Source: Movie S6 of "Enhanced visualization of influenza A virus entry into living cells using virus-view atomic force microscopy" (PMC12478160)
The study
The authors build a low-force atomic force microscope (AFM), with a very soft, narrow cantilever, combined with a confocal microscope. They use it to follow single influenza A virions and the plasma membrane of living MDCK (dog kidney) cells during the early steps of infection.

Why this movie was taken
It is a close-up of one virion during its uptake by a cell. MDCK cells stably expressing clathrin light chain a-EGFP were inoculated with Alexa Fluor 594-labelled influenza A/WSN (H1N1), about 200 particles per cell, at 37 °C. The single panel is a three-dimensional rendering of AFM surface height, in grey; no fluorescence is displayed. The authors coloured the virion's shape magenta. AFM sees only the outer surface, not the cell interior. One image every 5 s; the printed clock runs from -45 s to 50 s, with zero set by the authors at a reference point in the event. Scale bars: 500 nm lateral, 400 nm vertical.

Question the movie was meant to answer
How do the virion and the cell surface around it change in shape and height over the course of uptake, and when?

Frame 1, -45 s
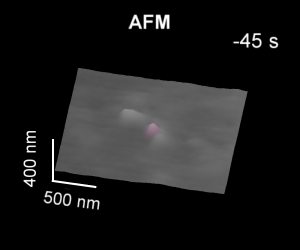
An influenza virion sits exposed on the surface of a living MDCK cell, still outside and not yet engulfed. It stands as a compact peak, probably roughly 100 nm high and somewhat under 200 nm across, broadened by the AFM tip. The membrane around it is nearly flat, with no obvious pit or encircling rim. Two low swellings lie close by, one touching the virion and a longer one a short distance away. They are probably membrane protrusions such as stubby microvilli or small ruffles, though other particles cannot be excluded from height alone.

From other work, viral haemagglutinin binds sialic acid on surface glycans. Each bond is weak, so many hold the particle together, while neuraminidase cuts them and lets it move. Many virions then enter by clathrin-mediated endocytosis: adaptors and clathrin bend the membrane inward, dynamin cuts the neck, and actin can help to pull in or close over the cargo. Acidification of the endosome later triggers fusion.

This movie tests the outer face of that process: whether the virion simply sinks, or the membrane also rises around it, and in what order. Clathrin is not displayed, so any coat beneath the virion remains unknown here.

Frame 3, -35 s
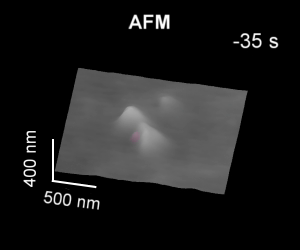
The cell is raising its membrane beside the virion while the virion's exposed part becomes smaller and lower, so uptake here does not look like simple sinking into a flat surface. The far swelling rose first, clearly by -40 s. The one touching the virion then grew sharply by -35 s, and both now stand well above it. Growth this fast supports the earlier reading of membrane protrusions, probably pushed by local actin polymerisation. A third, smaller swelling appears farther off, so the activity may be partly general ruffling and not solely a response to the virus.

The virion also shifts by roughly 200 nm relative to the far swelling, which stays put, and ends low against the flank of the nearer one. Haemagglutinin–neuraminidase crawling could move it, or the growing membrane could push it. Its reduced profile may mean early sinking or partial covering by membrane; height alone cannot separate these. No pit or closed rim is visible, so engulfment is not shown yet.

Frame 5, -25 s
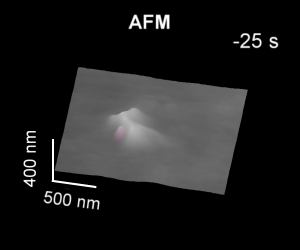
The cell joins its two separate protrusions into one continuous membrane ridge that flanks the virion on two sides, leaving it in an open-sided nook. The swellings fuse by -30 s, when the ridge is tallest, about 150 nm above the surrounding surface. By -25 s it has dropped to about 130 nm and puts out several arms, although its total footprint is slightly smaller. Actin remodelling probably redistributes the protruding membrane rather than simply adding to it, though actin is not visible here. The third, distant swelling has flattened away, so membrane activity is now concentrated beside the virus; one vanished bump cannot show that the virus triggered it.

The virion's top climbs from about 55 nm at -35 s to about 105 nm at -25 s, which argues against steady sinking: the earlier dip was more likely temporary covering, tilt or masking by the steep flank, and the rising membrane may also lift the particle. It travels about 150 nm, and the nearer swelling shifts the same way. This favours its being carried or pushed by moving membrane over independent crawling, without excluding the latter. No closed rim or pit is visible, so it remains outside.

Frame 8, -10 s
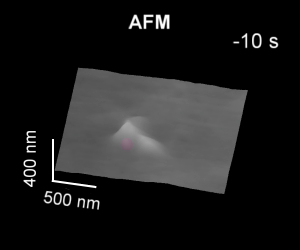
The virion has probably begun to sink into the cell surface, while the membrane beside it draws together into a single wall. The virus still stands up as a distinct peak at -20 s, but its top falls steadily, from about 105 nm above the surrounding surface at -25 s to about 85, 70 and 50 nm at -20, -15 and -10 s. By then it is only a low, rounded bump in the angle between the wall's two arms. Unlike the dip at -35 s, this loss builds over successive images and the virion's outline stays in view, so masking by the steep flank explains it less well. An inward-bending pit beneath the particle would fit, but so would membrane creeping over it, or the lowering of the protrusion that had lifted it.

The wall does sink over the same interval, from about 130 to 100 nm, and its footprint shrinks, so membrane is being drawn back here; actin is probably being disassembled or rearranged. The virion shifts again, by roughly 100 nm, and stays at the wall's foot. The side away from the wall remains open, so engulfment is not complete.

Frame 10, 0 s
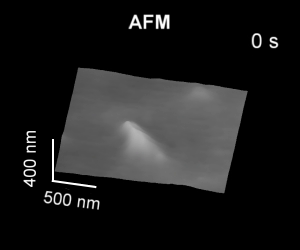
The cell has now probably covered the virion: membrane fills the nook where it lay, and no separate particle relief remains. At -5 s the virion is still a slight bump, its top under 40 nm above the surrounding surface, while the wall's two arms reach forward on either side of it. By 0 s its outline is no longer marked and a continuous flank, up to about 120 nm high, occupies its last position. The lobe behind the wall subsides over the same interval, so membrane seems to be redistributed toward the virus, probably by actin remodelling. The virion's shift of roughly 100 nm by -5 s is probably shared surface movement: in the authors' wider recording of this event (Movie S7), a second virion about 1.5 µm away shifts similarly.

Raised membrane where the virion vanished weakens the idea of simple sinking into a pit and favours membrane advancing over it, although inward bending underneath could occur too. Clathrin is not displayed here, but in Movie S7 its signal at this virion jumps to a clear maximum at 0 s, so a coat probably lies beneath the cover. AFM cannot show whether the cover has sealed or dynamin has cut a vesicle free. A distant swelling emerges at -5 s and grows by 0 s, so protrusive activity is again not confined to the virus.

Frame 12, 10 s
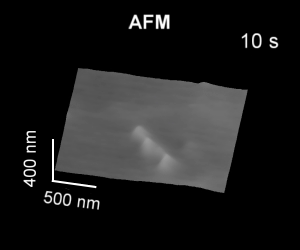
The cell is now pulling back the membrane it raised over the virion, and no particle marked as virus returns as the cover thins. The flank falls from about 120 to 85 nm within 5 s and narrows. By 10 s it has broken up into a row of three small peaks, with the surface in front of them nearly level again. If membrane had only masked the virion, this retreat should have exposed it, so it has more likely gone below the surface. The authors' wider recording of the same event (Movie S7) supports this: the virion's label stays at the site, while the clathrin signal that peaked there at 0 s falls back by 5 s. Loss of clathrin would fit uncoating of a new vesicle, but dynamin and scission were not imaged.

Subsidence within 5-10 s probably reflects actin disassembly or contraction, perhaps with membrane taken inward. The cell is not simply relaxing, though: a shoulder at one end of the ridge sharpens into a separate knob at 5 s and enlarges by 10 s. It is probably a protrusion, although height alone cannot exclude a particle. The distant swelling also loses roughly half its height and slides toward the edge of the view, so part of this retraction may be general surface turnover.

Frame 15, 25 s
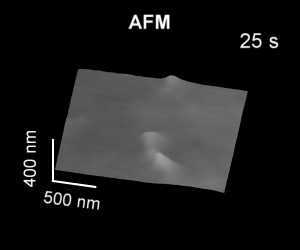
The cell keeps remodelling the membrane around the uptake site instead of settling flat, and no particle marked as virus reappears. Two of the three peaks merge into one short ridge by 15 s. The third sinks, then swells into a separate rounded dome by 20 s, and by 25 s it has broadened and joined the ridge through a low bridge. A dome this size could be mistaken for a re-exposed particle, but its spreading and joining favour membrane protrusion, probably driven by actin assembling and disassembling within seconds.

Far from the site, a protrusion rises at the edge of the view from 15 s and stands clearly by 20 s. It may be new, or the earlier distant swelling regrowing after sliding along this edge, since low ruffling continues just beyond it in the authors' wider recording (Movie S7). Either way, some protrusive activity is ordinary surface turnover. The continued absence of the virion supports its lying below the surface, but scission is still unproven. A faint dip several hundred nanometres from the ridge, about 100 nm across and at least 10 nm deep, coincides with a clathrin signal in Movie S7. It may therefore be a coated pit, but it is not at the virion's position.

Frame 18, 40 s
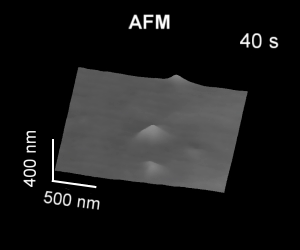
The cell breaks the bridge between the ridge's two parts, leaving two separate domes with nearly level membrane between them. The views at 30 and 35 s are one repeated image, so they cannot show a pause; in the authors' wider recording of the same event (Movie S7), a bridge about 20 nm high still joins the parts at 30 s and is gone by 35 s. By 40 s the larger dome keeps its height near 70 nm while the smaller sinks from about 70 to 55 nm, so remodelling continues, probably through actin, although actin is not seen. The distant protrusion is not steady either: in the wider recording it almost sinks away at 30 s and has regrown by 35 s. No particle marked as virus returns.

The small dip also persists, and at 40 s a low swelling, roughly 10 nm high, rises beside it without filling it. A clathrin signal coincides with the dip in Movie S7, so it is probably a coated pit. In other AFM work on COS-7 cells, an actin-dependent swelling beside a coated pit often grows over and closes it [PMC5953504]. This could be such a swelling starting, but an unrelated protrusion would fit too. The dip lies several hundred nanometres from both the domes and the virion's fluorescence, so it is probably not this virion's pit.

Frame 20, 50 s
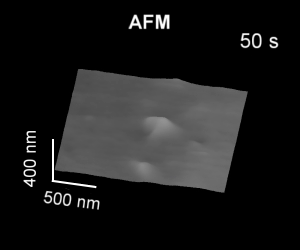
The cell goes on reshaping its membrane at the site. The larger protrusion swells from a pointed cone into a rounded dome by 45 s, then becomes a hooked, flat-crested ridge by 50 s. A rigid virion coming back to the surface should not change shape like this, so a protrusion reworked by actin remains likelier. The smaller protrusion persists with a slight shift. The distant one disappears from view by 45 s, but it has not collapsed: in the authors' wider recording (Movie S7) it moves just past the edge of this field and grows taller.

The small dip stays open beside the low swelling at 45 and 50 s, about 15-20 nm deep. If it is a coated pit, as its clathrin signal in Movie S7 suggests, the swelling has not closed it.

No particle marked as virus has returned in the 50 s since it was covered. In Movie S7 its fluorescence travels more than 1 µm between 45 and 50 s, far faster than the virion moved on the surface, which probably reflects motor transport of a vesicle inside the cell. Together this supports uptake by flattening, then membrane advance over the virion, then retraction. Height alone cannot show scission or clathrin's role.

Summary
Influenza virions bind sialic acid through haemagglutinin and, from other work, often enter through clathrin-coated pits, sometimes helped by actin. Here the cell's outer membrane was far from passive. At -45 s the virion stood exposed on a nearly flat surface beside two low swellings. By -35 s the cell had raised these into tall protrusions, and by -30 s they had joined into a ridge about 150 nm high flanking the virion, which had shifted sideways. The virion's top fell from about 105 nm at -25 s to under 40 nm at -5 s. At 0 s a raised membrane flank occupied its last position. The cell lowered and split this flank by 10 s, and no marked virion returned.

Remodelling continued to 50 s, while protrusions farther away also changed. Actin assembly and disassembly probably drove these changes, but actin was not imaged. Clathrin and fluorescence are not displayed here, but the authors' wider recording of the same event (Movie S7) shows clathrin peaking at the virion at 0 s and lost by 5 s. The virus label stays near the site, then travels more than 1 µm between 45 and 50 s. Uptake is therefore well supported, though scission was not seen.

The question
The outer sequence is fairly clear: membrane rises beside the virion (-40 to -30 s), the virion loses relief (-20 to -5 s), membrane covers its position (0 s), then the cover retracts (5 to 10 s). The ridge stood above the virion and was one-sided, and no closed ring was seen. This resembles closing by a one-sided bulge, the commonest closing pattern of coated pits in COS-7 cells [PMC10393992].

The loss of relief could be sinking, creeping membrane or lowering of the membrane that had lifted the virion. Scission cannot be timed, and 5 s sampling may miss short steps. The 30 and 35 s views are one repeated image, so that interval shows no pause. Identifying the virion depends on the authors' marking, because displayed height alone cannot.

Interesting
1. The virion moved about 350 nm from -45 to -25 s, partly together with the adjacent protrusion, while a second virion over 1 µm away in Movie S7 stayed nearly in place. From -10 to 10 s both shifted together by about 400 nm, so that later shift is probably shared surface movement. Moving membrane may carry virions toward uptake sites. Confidence is moderate for the movement and low for the cause; the scanning tip could also push. Compare tracks under neuraminidase inhibitors, actin inhibitors and different tip forces.

2. Distant protrusions also rose and sank within tens of seconds, so ordinary turnover is present. The late one did not collapse at 45 s; it moved out of view and grew. In the authors' EIPA-treated cell (Movie S9), however, a bulge still rose beside a virion from about -15 s, peaked as it was internalised and faded by 15 s, while two other bumps changed little. The covering bulge may therefore belong to entry itself rather than to chance ruffling. Confidence is low to moderate, from one event each. Count protrusions near virions, far from them and on uninfected cells, with a live actin reporter.

3. A dip about 100 nm across, clear from 20 to 50 s and several hundred nanometres from the domes, coincides with a clathrin signal in Movie S7. It is probably a coated pit unrelated to this virion, and a low swelling beside it from 40 s had not closed it by 50 s. Confidence is moderate. Align AFM height with clathrin and dynamin fluorescence, at faster scan rates.

